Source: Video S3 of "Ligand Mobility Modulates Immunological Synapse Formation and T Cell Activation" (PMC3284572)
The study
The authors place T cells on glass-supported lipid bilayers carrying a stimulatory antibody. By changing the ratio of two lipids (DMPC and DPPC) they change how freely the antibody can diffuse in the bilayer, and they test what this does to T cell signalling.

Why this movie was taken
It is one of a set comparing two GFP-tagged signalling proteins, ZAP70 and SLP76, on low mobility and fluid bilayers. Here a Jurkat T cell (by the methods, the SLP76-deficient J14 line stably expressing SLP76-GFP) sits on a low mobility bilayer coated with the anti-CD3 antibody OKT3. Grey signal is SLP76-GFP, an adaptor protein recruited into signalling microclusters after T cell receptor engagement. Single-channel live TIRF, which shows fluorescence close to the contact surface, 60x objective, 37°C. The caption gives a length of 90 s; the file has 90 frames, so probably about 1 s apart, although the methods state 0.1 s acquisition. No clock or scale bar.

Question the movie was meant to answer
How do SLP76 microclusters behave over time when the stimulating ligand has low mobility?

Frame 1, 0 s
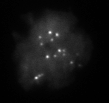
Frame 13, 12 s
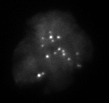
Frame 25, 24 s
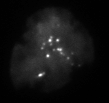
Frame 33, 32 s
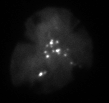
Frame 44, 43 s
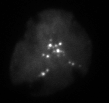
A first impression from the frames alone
SLP76 microclusters converge over long paths although the ligand is poorly mobile. Seen: the brightest upper cluster, its right-hand neighbour, the right-edge clusters and the lower cluster all travel toward the contact middle, while one inner cluster stays almost still, so the whole cell is not drifting. Inference: if OKT3-bound receptors are held by the slow bilayer, SLP76 must be pulled off them or handed from one receptor assembly to the next. Established: SLP76 movement away from receptors has been reported on immobilised antibody. Alternatives: receptors slip along with SLP76, or this patch of bilayer is more fluid than intended. Without a receptor label the movie cannot decide.

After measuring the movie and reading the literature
SLP76 clusters move inward on slow ligand
In one T cell filmed on a surface where its stimulating antibody can barely move, most spots of the adaptor protein SLP76 still travel toward the middle of the contact; this is real, and it is the result the source paper made the movie to show.

The causal part is untested: no receptor, ligand or actin is imaged in this cell, so the movie cannot show whether SLP76 leaves its receptors. What can be seen is the motion.

On a bilayer that barely lets its antibody move, clusters tied to that antibody should stay put. In this one cell most SLP76 clusters do not. Of 20 long tracks, 14 end at least 3 pixels nearer the centre, none ends farther out, and 6 hardly change radius; among outer tracks it is 9 of 10. Randomly signed steps give about 4 inward tracks and never more than 11 in 1000 runs. One inner spot shifts by under 2 pixels in 90 frames, which excludes stage drift, and the footprint grows. So the first reader's observation is right, except that not every cluster joins in.

The sister movies give context, one cell each. ZAP70, which binds receptor, moves inward in 11 of 87 tracks on the low mobility surface and 67 of 104 on the fluid one. Mouse ZAP70 shows 11 of 119 and 14 of 61, so the fluid contrast is weak there. SLP76 on the fluid surface gives 10 of 27. Against a simple story, 10 of 43 outer ZAP70 tracks on the low mobility surface also move inward, so receptors at the rim may not be wholly fixed.

The likeliest reading is that SLP76 assemblies are loosely tied to held receptors and carried by actin flow, which the authors saw on every surface. On anti-CD3 glass, others saw SLP76 and LAT beside the receptor with some pieces detached by inward flow, although most stayed. LAT condensates can grip actin through Nck and WASP. The motion is continuous with pauses and without large jumps, which offers no support for hops between distant receptor sites and leaves fine hand-off open. Vesicle transport, suggested by the authors, and a locally fluid patch also remain open; FRAP averaged over a 23 micrometre spot.

None of this was overlooked. The paper says SLP76 clusters moved centripetally even on low mobility bilayers and cites this very movie; Figure 3A draws the tracks and 3B and 3C plot displacement and speed. Its Discussion says this agrees with earlier coverslip work. The only leftover is a single cluster that seems to leave a lagging piece, one event with an equally good plain reading. Score low.

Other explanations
(1) Receptor slips or is dragged with SLP76: against, ZAP70 is mostly still in 2 of 2 low mobility cells and in Fig 3B; for, the 10 of 43 outer ZAP70 tracks in S1 that do move inward. The nominal mobility may differ: Fig 3A labels the ZAP70 panel D=0.09 and the SLP76 panel D<0.09. Untested in this cell. About 10%. (2) Locally fluid bilayer patch: FRAP of the 3/7 mix recovers only about 6% in 900 s but over a 23 um spot, so it cannot see sub-micron patches; Fig S2 shows neutravidin makes a 70% DMPC bilayer uneven. A still spot beside moving ones would fit. About 8%. (3) Vesicles under the membrane, moved on microtubules: offered by the authors; single-colour TIRF cannot tell. About 15%. (4) Drift, shrinkage or focus change: rejected by the still spot and growing footprint. Below 2%. (5) Hand-off between fixed receptor assemblies (the first reader's second option): motion is continuous with pauses, 5-frame speeds 0.06-0.75 px/frame for the moving tracks, largest raw step 1.84 px, so no large jumps; fine hand-off is untested and can coexist with the preferred reading.

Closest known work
Nearest: PMC3284572 (source, opened), the same cell type, surface and result; nothing is left as new for the main claim. PMC6336795 (opened): on coverslip-bound anti-CD3, SLP76/LAT domains sit next to ZAP70/TCR domains and a portion detach under inward actin flow; differs by glass, two colours, and most domains immobile. PMC6624021 (opened): LAT condensates move radially on OKT3 + ICAM-1 bilayers and couple to actin through Nck/WASP; differs by mobile ligand and by following LAT. PMC5778112 (opened): Jurkat actin flow on immobile and mobile OKT3; lists Nguyen 2008, whose title names actin-dependent centralisation of SLP76 clusters (not opened). PMC2719804 (opened, passages only): Vav1 clusters, colocalised with SLP76, described as stable on anti-CD3 coverslips; inward motion not reported in the passages read.

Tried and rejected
Whole-frame registration for drift: gave a false -7.2 px shift at one lag, because the spots themselves move; the still spot was used instead. Brightness growth as recruitment: rejected, spots saturate. 'Low mobility makes SLP76 go farther' from S3 against S4: rejected, one cell each, and Fig 3B-C shows no such trend over many cells. Large jumps between receptor sites: none. Random-step null, centre shift and threshold sweep: the inward bias survives all three. S6 as a clean fluid positive control: it is not one with this tracker (14 of 61 inward).

